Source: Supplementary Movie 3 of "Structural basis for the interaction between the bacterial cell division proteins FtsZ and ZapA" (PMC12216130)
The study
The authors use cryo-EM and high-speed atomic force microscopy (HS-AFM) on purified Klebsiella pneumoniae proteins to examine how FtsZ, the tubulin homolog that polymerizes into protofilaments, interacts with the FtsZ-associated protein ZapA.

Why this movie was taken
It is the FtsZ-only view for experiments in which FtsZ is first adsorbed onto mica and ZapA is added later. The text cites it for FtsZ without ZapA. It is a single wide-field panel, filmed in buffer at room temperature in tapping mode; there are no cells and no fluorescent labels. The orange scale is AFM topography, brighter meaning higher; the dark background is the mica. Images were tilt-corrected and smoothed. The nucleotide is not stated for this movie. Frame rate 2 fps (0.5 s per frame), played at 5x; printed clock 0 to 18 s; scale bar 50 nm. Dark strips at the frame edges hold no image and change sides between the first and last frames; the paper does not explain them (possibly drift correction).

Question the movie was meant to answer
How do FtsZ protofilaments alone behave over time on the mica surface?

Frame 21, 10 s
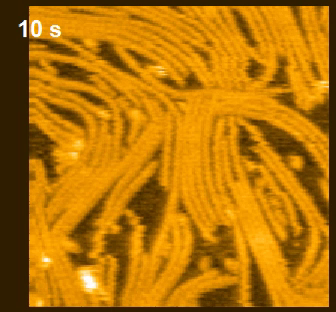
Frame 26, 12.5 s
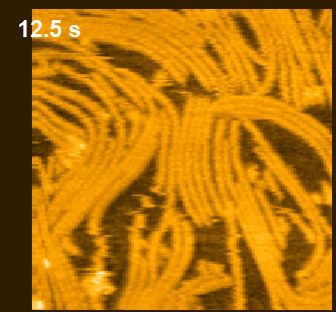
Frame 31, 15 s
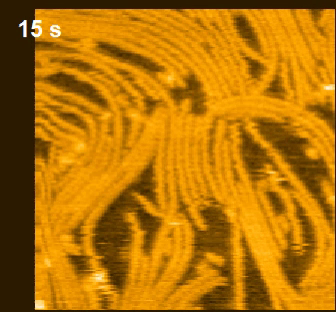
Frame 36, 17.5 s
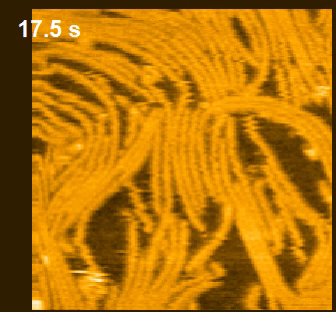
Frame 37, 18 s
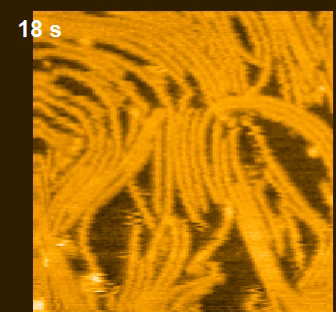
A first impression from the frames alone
A severed protofilament pivots and is captured by a different bundle. Seen: the strand is intact at 15 s and cut by 15.5 s. Its upper part swings with a streaky tip, and by 17.5 s it joins the bundle below the trunk as a smooth curve that still holds at 18 s. The lower piece leans onto the thick bundle. Inference: one break feeds polymer to two bundles without growth, a possible crosslinker-free remodelling route. It is a single event, and tip force may have cut the strand.

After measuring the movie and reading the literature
A snapped FtsZ strand swings onto a neighbour
In one movie, a single strand of the bacterial division protein FtsZ breaks and its loose end swings over and rests against a neighbouring group of strands for the last second; whether the microscope needle broke it cannot be settled, and a similar touch nearby came undone within half a second.

The key tests of cause cannot be run: no trace/retrace images, force series or second FtsZ-only movie is available. What can be said is that one strand broke, swung and touched a neighbour: one event in one movie.

By 10.5 s the trunk ends beside it had retreated, leaving one strand between trunk and thick bundle. It is 6-7 nm wide, as expected for one protofilament, and stays continuous through 15 s. At 15.5 s the lower part stands in place, the upper part lies to the left, and the middle is missing or streaky. The upper part then swings about its root near the trunk, and from 17 s its end touches the fan to the lower left until the movie stops. Through 17 s its visible length, 33 nm, fits the piece available (26-38 nm), so no growth is needed; later traces run into the target and cannot be used.

The claim that one break feeds two bundles is not supported. The lower stump leans beside the thick bundle and still flickers. The upper end rests against a stub of the fan, and the join stays below full filament height. As a control I measured a similar free strand in the void to the left: it made a nearly equal contact in frame 35 (336, against 344-364 here) and had let go by frame 36. Three frames of touching do not prove capture.

Whether the tip broke the strand is undecided. Gap, fragments and a horizontal streak share rows in one frame, and opening drift suggests an upward scan in which the strand vanished under the tip. But six other frames have stronger streaks, and the scan-direction test is not significant over the movie. Loss of subunits after free protein was washed away would look alike.

The five other movies all contain ZapA; none of the sampled frames shows a clear match, and most cannot test it. The paper says only that FtsZ fluctuates somewhat, with one still of FtsZ alone, a height histogram and stills with ZapA. The nearest paper opened, on S. aureus FtsZ, reports fission and parallel arrangement without crosslinkers and cites fragmentation, annealing and bundling for E. coli; breaking depends on how weakly filaments are held. What remains new is one K. pneumoniae example followed at half-second steps, of modest interest.

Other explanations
1. Spontaneous break (subunit loss, hydrolysis or thermal), the tip only recording it: about 45%. For: fission on mica is reported for other species; unbound protein was washed off. Against: gap and streak share rows and frame, though that may be chance. Nucleotide not stated.
2. Newly landed polymer or a display/splice artefact: about 5% together. Against: the strand stays rooted by the trunk with intermediate positions seen; surrounding bundles stay registered with offsets of 1-3 px.
Separate question, whether this is remodelling in which a break stably feeds two bundles: about 10%. For: contact on one side for 3 frames. Against: the lower stump stays loose; the saddle stays below full filament height; the 1 control contact of similar strength (336 against 344-364) was undone in the next frame.

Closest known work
Nearest: PMC7914567 (opened, passages): HS-AFM of S. aureus FtsZ on mica without crosslinkers reports fission and parallel arrangement, and says earlier AFM of E. coli FtsZ described fragmentation, annealing and bundling. Same: FtsZ only, mica, break plus lateral association. Differs: species, added protein and nucleotide; no single strand followed from break to contact in the passages read. Left as new: one K. pneumoniae example at 0.5 s per frame.
PMC6566678 (opened, passages): E. coli FtsZ on lipid; loosely bound filaments break and reorganise, tightly bound ones do not. Differs: lipid anchoring, slower AFM.
PMC2776577 (opened, passages): model of FtsZ on mica, bond about 12 kT, lateral attraction about 0.5 kT; bundling without crosslinkers is expected.
PMC9111741 (opened, passages): review of surface effects.
Mingorance 2005 (J. Biol. Chem.) seen only as a citation.

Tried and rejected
Against my own reading:
- Streak as a tip-cut signature: weakened. A mica-only detector that does pick up frame 32 (40-46) finds stronger streaks in frames 8, 12, 27, 30, 34, 35. Tip probability lowered from 65% to 50%.
- Scan direction: favoured bottom-up only in the opening frames; not significant overall.
- Left-void contact: first reported as frames 34-35; measured, only frame 35 is contact (204 in 34, 336 in 35).
- Length in frames 36-37 exceeds the available piece because the trace enters the target; not used as growth or annealing.
- The 'bright anchor' is not equally bright in all frames (dim in 31, 32, 36), so continuity rests on the strand's root position.
Other: first whole-row streak detector found nothing but missed the visible streak, so its null is not counted. Search for tip-cut filament literature returned nothing useful.

